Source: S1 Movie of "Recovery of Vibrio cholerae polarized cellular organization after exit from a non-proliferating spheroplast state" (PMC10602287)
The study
V. cholerae is normally a curved rod. In L-arabinose it turns into non-proliferating, wall-deficient spherical cells (spheroplasts). The authors wash out the L-arabinose and follow single cells by live time-lapse microscopy, asking how cell shape and internal organization behave afterwards.

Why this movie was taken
It is part of the basic description of untreated spheroplasts (no antibiotics) after L-arabinose removal. Cells are N16961 derivatives, probably strain EGV616, on M9 minimal medium agarose pads at 30°C. Green is YGFP in the cytoplasm; red is mCherry exported to the periplasm (the space between inner and outer membranes). Top panel: bright field, reconstructed from a stack of focal planes. Bottom panel: green and red fluorescence of the same field, taken at one focal plane. One frame every 5 min, 149 frames, so about 12 h if no frames were dropped. No clock or scale bar is visible in the frames seen.

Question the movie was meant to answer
What happens over time to the cell's outline, its cytoplasm and its periplasm once L-arabinose is removed?

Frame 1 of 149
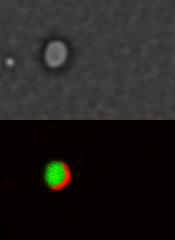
*V. cholerae* normally keeps its curved rod shape because a thin peptidoglycan wall, lying in the periplasm between the inner and outer membranes, resists turgor and guides growth. The rod-shape machinery (MreB and its partner synthases) inserts new wall along the flanks, and FtsZ directs septation. L-arabinose has left this cell wall-deficient, probably by disturbing sugar-phosphate metabolism and so wall synthesis. Removing it tests whether the cell can rebuild a wall, and whether it can recover a rod shape and divide without an intact wall as template.

At the start the cell is a spheroplast with no rod axis, curvature or constriction. The slightly ovoid body seen in bright field coincides with YGFP, so it is the cytoplasm; cytoplasm and periplasm together make a rounder cell. Both membranes still act as barriers: YGFP fills a compact, even cytoplasm, while periplasmic mCherry stays outside it without obvious mixing and has not leaked away. The two compartments are no longer concentric, however. The periplasm has pooled into a thick crescent along one side, and the cytoplasm sits against the opposite side, where any periplasm is too thin to resolve. The outer membrane has probably lifted off the inner membrane there, as expected when the wall that spaces and tethers them is weakened, although a small offset between the fluorescence channels could exaggerate the crescent. One frame cannot show whether the cell is growing.

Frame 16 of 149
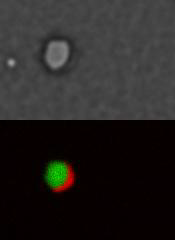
Over about 75 minutes the cytoplasm begins to reshape and grows by about 15% in area, without yet making a rod. Its smooth oval outline, which bright field shows apart from the faint periplasm, becomes angular, flattening at one end between two blunt corners; this emerges gradually and is clear from about 50 minutes. A fluid envelope under even tension would tend to round up, so lasting corners suggest that parts of it now yield or resist differently. Patchy new peptidoglycan or uneven remnants of old wall could do this, and one corner lies near the edge of the periplasmic crescent, where the outer membrane lifts away; no wall marker is imaged to decide.

The periplasmic mCherry crescent thickens by about a sixth but draws back from the flattened end, so its area changes little. The pooled fluid is therefore gathering on one side more than the periplasm as a whole is expanding. YGFP dims steadily but stays confined and even. Its total falls by about 15%, so some bleaching combines with dilution by growth, and lysis is unlikely. The cell shows no constriction or sustained elongation, so any wall repair has not yet restored a rod axis or division.

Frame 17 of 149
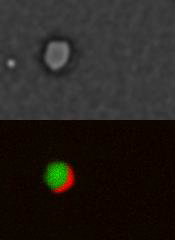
The spheroplast did not visibly change in these five minutes: its cytoplasm keeps the flattened end, both blunt corners and the taper toward the opposite end. That persistence is mildly informative, because a purely fluid envelope would be expected to relax toward a round outline within seconds to minutes. Something is probably holding the corners, whether new peptidoglycan, old wall remnants or the line where the outer membrane lifts away from the cytoplasm, and this movie cannot separate them.

The two compartments also remain distinct, with YGFP filling the cytoplasm and periplasmic mCherry still pooled in the same one-sided crescent, so neither membrane shows a sign of failing. The slight rise in fluorescence spans the empty background too, so it does not indicate protein leaking or new expression. Any wall rebuilding or growth is too slow to register over one interval, and the cell still has no rod axis or constriction.

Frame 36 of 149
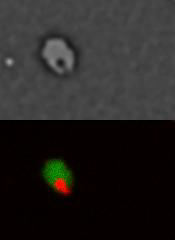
The cytoplasm is growing around the pooled periplasm and turning it from an outer crescent into a nearly enclosed pocket. Over about 95 minutes the mCherry crescent first shortens and thickens. From about frame 27 the cytoplasm's face there becomes a notch, then two arms extend past it and converge. By now they almost surround a dark round cavity that coincides with mCherry, whose tail toward the cell edge suggests a narrow neck still open to the outer periplasm; one focal plane cannot settle that.

Probably the inner membrane and cytoplasm are expanding faster than the outer membrane gives them room, so they spread along its inside and fold around the trapped fluid. The pool also loses about a quarter of its visible area while mCherry in it brightens by a similar fraction, as expected if it loses water or gathers into a deeper shape while keeping its protein. YGFP stays out of the pocket, so the inner membrane still seals, and the cytoplasm is larger and more elongated, without a constriction.

In a companion movie (S16), a spheroplast kept in A22, which inhibits MreB, forms the same notch and pocket, so this infolding probably does not need MreB-directed wall growth.

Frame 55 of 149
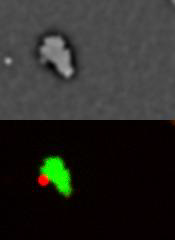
The pooled periplasm first spreads back around the cell and then drains abruptly into a round bleb, while the cytoplasm pushes out a tapering arm. By frame 42 the cavity has closed and mCherry lines the advancing tip. Fainter mCherry also appears along the whole cytoplasmic edge and strengthens until frame 53, while its total barely changes. The pocket therefore emptied into the outer periplasm rather than sealing off, and for about an hour the periplasm approached its normal arrangement as a continuous thin layer.

That layout collapses within ten minutes. A small bleb first appears at frame 54 on the concave flank, away from the tip where most mCherry lay. By frame 55 the tip has lost its pool and the rim on the far side has dimmed by about half. Such rapid collection from distant parts means the bleb opened into a connected periplasm. Outer membrane probably gave way where it was weakly anchored, and the growing cytoplasm may have pushed fluid there; neither is directly visible. The bleb lacks visible YGFP, so the inner membrane still holds.

The cytoplasm's lobes and indentations suggest uneven growth or restraint, perhaps from patchy new wall, rather than a uniform rod or clear division. Total YGFP roughly triples while the background stays flat, which fits renewed synthesis.

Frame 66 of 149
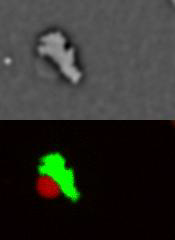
The periplasmic bleb is now swelling, probably by taking up water, rather than just collecting displaced fluid. Over about 55 minutes it roughly doubles in diameter, or about eightfold in volume if spherical, and mCherry visibly dims from about frame 64. That fits a limited pool of protein being diluted, though earlier clipping of the signal prevents a protein balance. In bright field the bleb is nearly transparent, so its contents are much less dense than cytoplasm. Its even fill and sharp edge argue against rupture, although slow leakage or bleaching could contribute to the dimming.

Pressure from growing cytoplasm may have started the bleb, but cannot easily explain this dilution. Trapped solutes probably draw in water while slack or newly made outer membrane supplies area, with little wall to restrain it.

The cytoplasm keeps growing irregularly: its arm lengthens and a cleft deepens on the flank opposite the bleb. YGFP stays out of the bleb, and the lobes remain joined, so the cleft is not yet division.

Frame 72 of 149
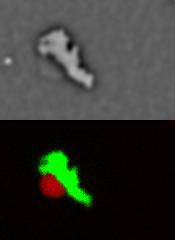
Growth is now concentrated in the arm, which is becoming a short rod-like extension. Over 30 minutes the cytoplasm's long axis increases by roughly a fifth, mostly because the arm's tip advances while its width stays fairly constant. Swelling under turgor alone would tend to widen a soft envelope, so this part probably has enough rebuilt wall to resist turgor sideways, perhaps with MreB guiding insertion. Squeezing along a confining outer membrane could contribute. The wide end stays lobed, so any shape control is local.

The periplasmic bleb barely enlarges now, becoming slightly oval along the arm, and mCherry dims only a little. Water entry has therefore probably slowed, through solute dilution or limited outer membrane area.

At the wide end, a small notch is closing into a YGFP-poor hollow, possibly another infolding of the inner membrane, though no mCherry is visible inside. The cleft persists without separating the lobes, so there is still no division.

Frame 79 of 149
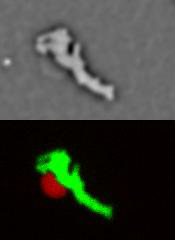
The cell is now mostly building a rod. Over 35 minutes its cytoplasm lengthens by roughly a third, a larger gain than in the previous interval, as the arm's tip advances steadily while the arm keeps its width or narrows slightly. Lengthening without widening strengthens the case for locally rebuilt wall that resists turgor sideways, as MreB-guided insertion does in normal rods. The arm also curves gently. *V. cholerae* normally curves through the periplasmic filament protein CrvA, but uneven wall growth could bend it too.

The periplasmic bleb barely changes in size or mCherry signal, so water entry has nearly stopped. Because the arm extends well beyond the bleb, squeezing against it is now an unlikely driver of the arm's growth.

The wide end remains misshapen: its YGFP-poor hollow lengthens and the opposite cleft deepens beside a more distinct spur. The hollow still lacks visible mCherry, so its contents remain unknown. The cytoplasm stays continuous, without a clear septum.

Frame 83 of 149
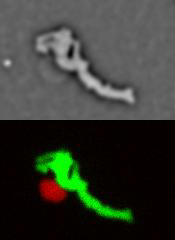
The cell keeps elongating as a rod, and the growth looks spread along the arm rather than confined to its tip. In 20 minutes the arm lengthens by roughly a third at near-constant width. Its blunt, flared end is carried forward with its shape intact, while the small bumps along its flank appear to move apart. That pattern fits wall insertion along the sides behind a relatively inert pole, as MreB-directed synthases do in normal rods, though no wall marker confirms it.

The misshapen end is not being remodelled into a rod. Its spur extends to meet or overlap the main lobe, nearly enclosing the cleft as a YGFP-poor slot. No mCherry is visible there, so it may be outside medium rather than periplasm.

Late in the interval, the periplasmic bleb withdraws from the notch beside the wide lobe and flattens slightly, still touching the cytoplasm lower down. Its mCherry is retained, so this looks like partial loss of contact or displacement by the growing cell, not rupture.

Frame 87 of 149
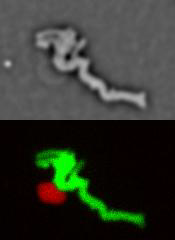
The rod-like arm keeps elongating but is now bending at fixed sites, so its gentle curve becomes a zigzag. Over 20 minutes it lengthens by roughly a fifth while its width stays constant or narrows slightly. The flared tip is again carried forward intact, and both the stretch beyond the outer bend and the one before it lengthen, which supports growth along the sides. At the outer bend, one of the old flank bumps sits on the inner side. Probably that patch of wall is inert while the opposite side keeps inserting material, so the rod turns around it; buckling against friction with the agarose could do the same. Bends in opposite directions weaken the earlier CrvA suggestion.

The spur swings away and straightens into a thin side branch with a free tip. That corrects the earlier reading of a nearly enclosed slot: it is a cleft open to the outside.

The periplasmic bleb flattens slightly but keeps its mCherry, and the cytoplasm remains continuous without a septum.

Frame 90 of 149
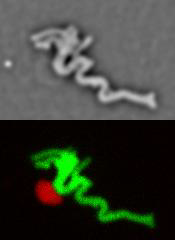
The cell is now adding length faster than its ends can move apart, so the rod-like arm folds. In 15 minutes the arm's path grows by roughly a quarter, while the straight distance between its ends rises by only about a tenth, nearly all of it before frame 89. Every bend tightens together and the last straight stretch starts to bow. That favours buckling, with lengthwise wall growth working against drag or adhesion on the agarose, though inert wall patches may still set where the bends form.

Elongation is not confined to the arm. The thin side branch lengthens, the forked wide end stretches into two narrow prongs, and the loop around the cleft becomes longer and slimmer. This revises the earlier view that the misshapen end is not being remodelled: several sites probably now direct rod-like growth at once. YGFP dims in the arm although its total over the cell still rises, so growth is probably thinning or diluting the cytoplasm rather than losing protein.

The periplasmic bleb tilts with the cell but keeps its mCherry, and no septum is visible.

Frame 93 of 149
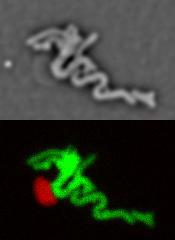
The cell appears to complete its first division, releasing a short daughter from the end of the rod-like arm. A narrowing appears behind the flared tip by frame 92. Five minutes later the arm ends bluntly there, and the terminal piece lies offset beside it, with a dim gap in YGFP between them. Both pieces keep YGFP, which argues against rupture. FtsZ-directed septation probably built new poles before the last wall link gave way, although FtsZ is not imaged and a very sharp kink is not excluded in one plane. The sideways slip fits release of compression and so supports buckling: the flared tip barely moves while the bends behind it tighten into stacked folds.

The daughter inherits the old misshapen pole, but its other end is newly made. Meanwhile the side branch and prongs lengthen, so the main body keeps growing. The periplasmic bleb narrows against the shifting cytoplasm and keeps its mCherry; the daughter shows no comparable bleb.

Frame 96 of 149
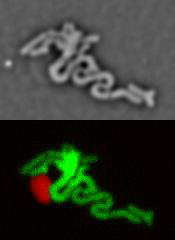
The cell has now clearly divided at the end of its arm, and a second division probably follows 15 minutes later in the side branch. The first daughter's new pole and the arm's new tip slide past each other until they lie side by side, each with a free blunt end, which makes the sharp kink considered earlier unlikely. The daughter's flared old pole barely moves, so both pieces probably keep elongating after separation.

The side branch develops a slight kink by frame 95; by frame 96 its outer piece has swung aside from a short stub, with a dim gap in YGFP at the junction. Division at narrow, rod-like sites suggests FtsZ-driven septation works wherever rod geometry is restored, while the wide body remains undivided.

Elsewhere, the arm's folds tighten into near loops and the prongs lengthen. The advancing prong meets the periplasmic bleb, which flattens there without losing mCherry, so it remains sealed but deformable.

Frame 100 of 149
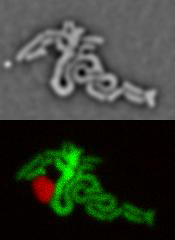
The last broad part of the former spheroplast is now being converted to narrower, rod-like geometry. Over 20 minutes the wide body slims, the cleft beside its short spur opens, and its intense YGFP patch shrinks and dims. Its cytoplasm is therefore probably becoming thinner in depth too, as lateral wall insertion adds surface around a limited volume; a slight focus change could contribute. The adjoining hairpin lengthens markedly, driving its bend outward past the periplasmic bleb, while the arm's other folds tighten into coils. Continued growth against drag, rather than relaxation, best explains both.

The side branch's two pieces now lie parallel with separate ends, strengthening the case for division there. Another division probably occurs at the arm's last sharp kink, where a dim YGFP gap appears by frame 100 and would release a second terminal cell; one plane cannot exclude a tight bend.

The bleb shifts into space left by the moving hairpin but keeps its mCherry, so it behaves as a sealed, deformable compartment that takes no visible part in rod growth.

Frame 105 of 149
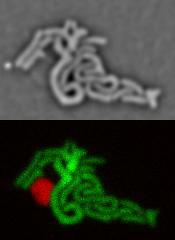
The former spheroplast keeps spending its growth on length. The rod bordering the periplasmic bleb elongates over these 25 minutes, but instead of driving straight outward, its hairpin bend broadens and rolls beneath the arm's coils while the inner limb bows into a second curve. Sustained lateral wall insertion under confinement by neighbouring segments and agarose drag probably explains this; relaxing folds would straighten.

The division suspected at the arm's last sharp kink is now better supported. The zigzag junction persists to frame 103, then within one interval the terminal cell shifts and the arm's end slides between it and the first daughter. A sudden slip fits septation finishing and releasing stored compression, though one plane cannot prove separation.

The two prongs now lie nearly parallel, as the shorter one extends until their tips are almost level. The intense YGFP patch shrinks further as the wide body slims, consistent with thinning. The periplasmic bleb retains its size and mCherry, so it still appears sealed.

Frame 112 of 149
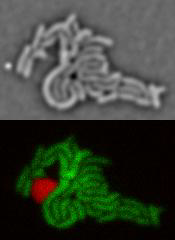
Division is catching up with growth, turning the folded filament into a colony of shorter, rod-like cells. The prongs break first: one slips past its stump at frame 106, and by frame 109 both outer parts are short rods lying side by side. Between frames 107 and 109 the arm's rounded fold gives way to aligned segments with angular ends, while the curl beneath the coils becomes nested arcs and its central space fills. Such abrupt repacking probably follows septation releasing stored bending, although sharp kinks in crowded stretches could look similar. By frame 111 another break appears along the arm's lower edge.

The former wide body becomes a slender fork, and its intense YGFP patch has nearly gone, supporting thinning. The junction remains branched, and so does the first daughter's flared pole, whose limbs lengthen into a three-armed form. Old misshapen sites therefore keep their branching but are not inert.

The periplasmic bleb is squeezed into a wedge by the surrounding rods but keeps its mCherry, so its membrane still seals.

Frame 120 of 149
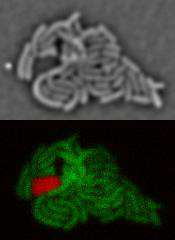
The cells keep growing and dividing while still packed together, so the old filament becomes a dense microcolony that relieves crowding by sudden slips. The stalk joining the forked former body to the large lower arc gives way between frames 113 and 115. It folds into a knot, where short segments lie by frame 119, so division has probably separated the fork from the arc. The bright, blurred knot, also strong in YGFP, suggests cells stacking in depth rather than renewed swelling. The arc sharpens into an angle at its lowest bend from frame 113, and by frame 116 the terminal daughters have tilted abruptly into a fan. The free rod atop the coils bends down against them from frame 113, with a break behind it by frame 116. These changes fit septa releasing or redirecting growth pressure, although sharp kinks are not excluded.

The fork and the flared pole remain recognisable, but the flare's limbs have grown to about rod length. Misshapen sites are therefore probably being outgrown along their limbs rather than reshaped as a whole. The periplasmic bleb becomes nearly four-sided between neighbouring cells but keeps its mCherry, so it remains sealed and passive.

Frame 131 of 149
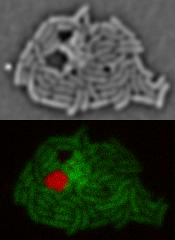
The descendants now grow as an ordinary crowded microcolony, with division straightening what remained of the filament. The large lower arc breaks just beneath the periplasmic bleb by frame 122. Its smooth curve then becomes a chain of straight segments meeting at angles, and the nested arcs inside it become rows of short, aligned rods. Division probably releases the stored bending, and newly freed rods align by pushing on their neighbours. Since straight rods emerge from the curved stretches, much of that curvature was probably held by confinement rather than built into the wall.

Division now also reaches the first daughter's flared pole. Between frames 120 and 122 its longest limb pivots away, probably as a separate rod, leaving a two-armed remnant that opens into a V. Septation can therefore prune a branched pole once its limbs are rod-like.

The central knot remains bright and blurred, so cells there probably still overlap in depth.

Growing rods close around the bleb, and between frames 127 and 131 it goes from elongated to compact and nearly rounded. Its outline shrinks by about a seventh while mCherry brightness rises at most slightly, so it probably rounds up with little water loss, and its membrane still seals. The neighbouring gap lacks both markers and is probably space between cells, not a second bleb.

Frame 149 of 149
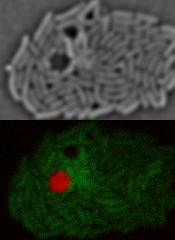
The recovered lineage ends as a growing microcolony of short rods, many straight, so wall building and division have become routine in most descendants. Over 90 minutes its visible footprint grows by at least a third, an underestimate because cells leave the field. Rods fill the bay beside the terminal daughters. The smooth chain lining it bows outward, then breaks between frames 140 and 143 into separately angled rods, probably as completed divisions release crowding stress. The interior becomes patches of aligned rods. The knot stays blurred, so some cells may still overlap there.

The periplasmic bleb is left behind as an inert remnant. From polygonal it becomes round without clear further shrinkage, and it keeps its mCherry, so its membrane still seals and probably rounds under tension as its neighbours rearrange. No rod shows visible mCherry, perhaps because their thin periplasms fall below the display range. A new unlabelled hole closes between rods at the colony edge, supporting the earlier gap as extracellular space. YGFP dims broadly, consistent with dilution or bleaching.

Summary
A wall-deficient *V. cholerae* cell appears to regain rod growth locally before it regains division, leaving most of its swollen periplasm behind. For about 3 h the spheroplast enlarges while its cytoplasm folds around pooled periplasmic mCherry. The pocket then empties, and mCherry spreads around the whole cytoplasm until 4.3 h (frame 53). Within ten minutes most of it drains into a flank bleb (frames 54–55), which swells and dims until about 5.4 h (frame 66), probably by taking up water, then nearly stops. Meanwhile the lobed cytoplasm sends out an arm. From about 6 h it lengthens at near-constant width, as expected if rebuilt peptidoglycan resists turgor sideways and MreB-directed insertion spreads along the flanks. By 7.4 h growth outpaces end-to-end extension and the filament folds, probably buckling against agarose. The first division appears around 7.7 h (frames 92–94), at a narrow site near the tip. The wide body then slims into a fork, and repeated divisions produce a packed microcolony of short rods by 12.3 h. The bleb remains, rounded and mCherry-filled.

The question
The movie answers this clearly for outline and cytoplasm, and partly for periplasm. The outline goes from near-round (frame 1) to lobed (66), to a branched, folded filament (87–105), then to dividing rods (112–149). Cytoplasmic YGFP stays confined, so the cell grows without visible lysis. It is continuous until about frame 93, then partitioned among descendants. Its total rises about sixfold from frame 35 to 90, then nearly levels while cells keep spreading, so later dimming is largely dilution. Periplasmic mCherry goes from crescent (1–16) to near-enclosed pocket (36), thin rim (39–53), then bleb (54–66), which persists to frame 149. Whether rods regain a normal thin periplasm is unresolved, because none shows visible mCherry. Wall synthesis is inferred. In companion movies, one spheroplast kept in A22 (S16) and one in cefsulodin (S12) enlarge without making rods, which supports that inference.

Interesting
1. The bleb is neither reabsorbed nor visibly ruptured, suggesting that recovery can bypass an enlarged periplasm instead of repairing it. The rim's rapid drainage shows that the bleb began connected; later separation is only probable. A second untreated cell (S2) also empties an enclosed pocket and then abruptly forms mCherry blebs. FLIP (repeatedly bleaching mCherry in the bleb or an adjoining rod and watching for loss in the other), with an outer-membrane label, would test continuity.

2. Early divisions occur at narrow sites, and misshapen sites seem to be outgrown rather than reshaped: the flared pole's limbs lengthen and one swings free by frame 122. Rod growth and septation may both need local rod geometry. In *Bacillus subtilis*, round cells also regain rods from small bulges where MreB aligns (PMC5854468). I am fairly confident of the pattern, less of the cause. Pulse-chase fluorescent D-amino acids with FtsZ and MreB fusions, across many cells, would show where wall is made and kept.

3. The filament folds, yet straight rods emerge after division, suggesting that curvature is mostly imposed by buckling. I am moderately confident. Softer agarose should reduce folding, cutting filaments by laser would show whether they spring straight, and a *crvA* mutant would test the filament protein's role.

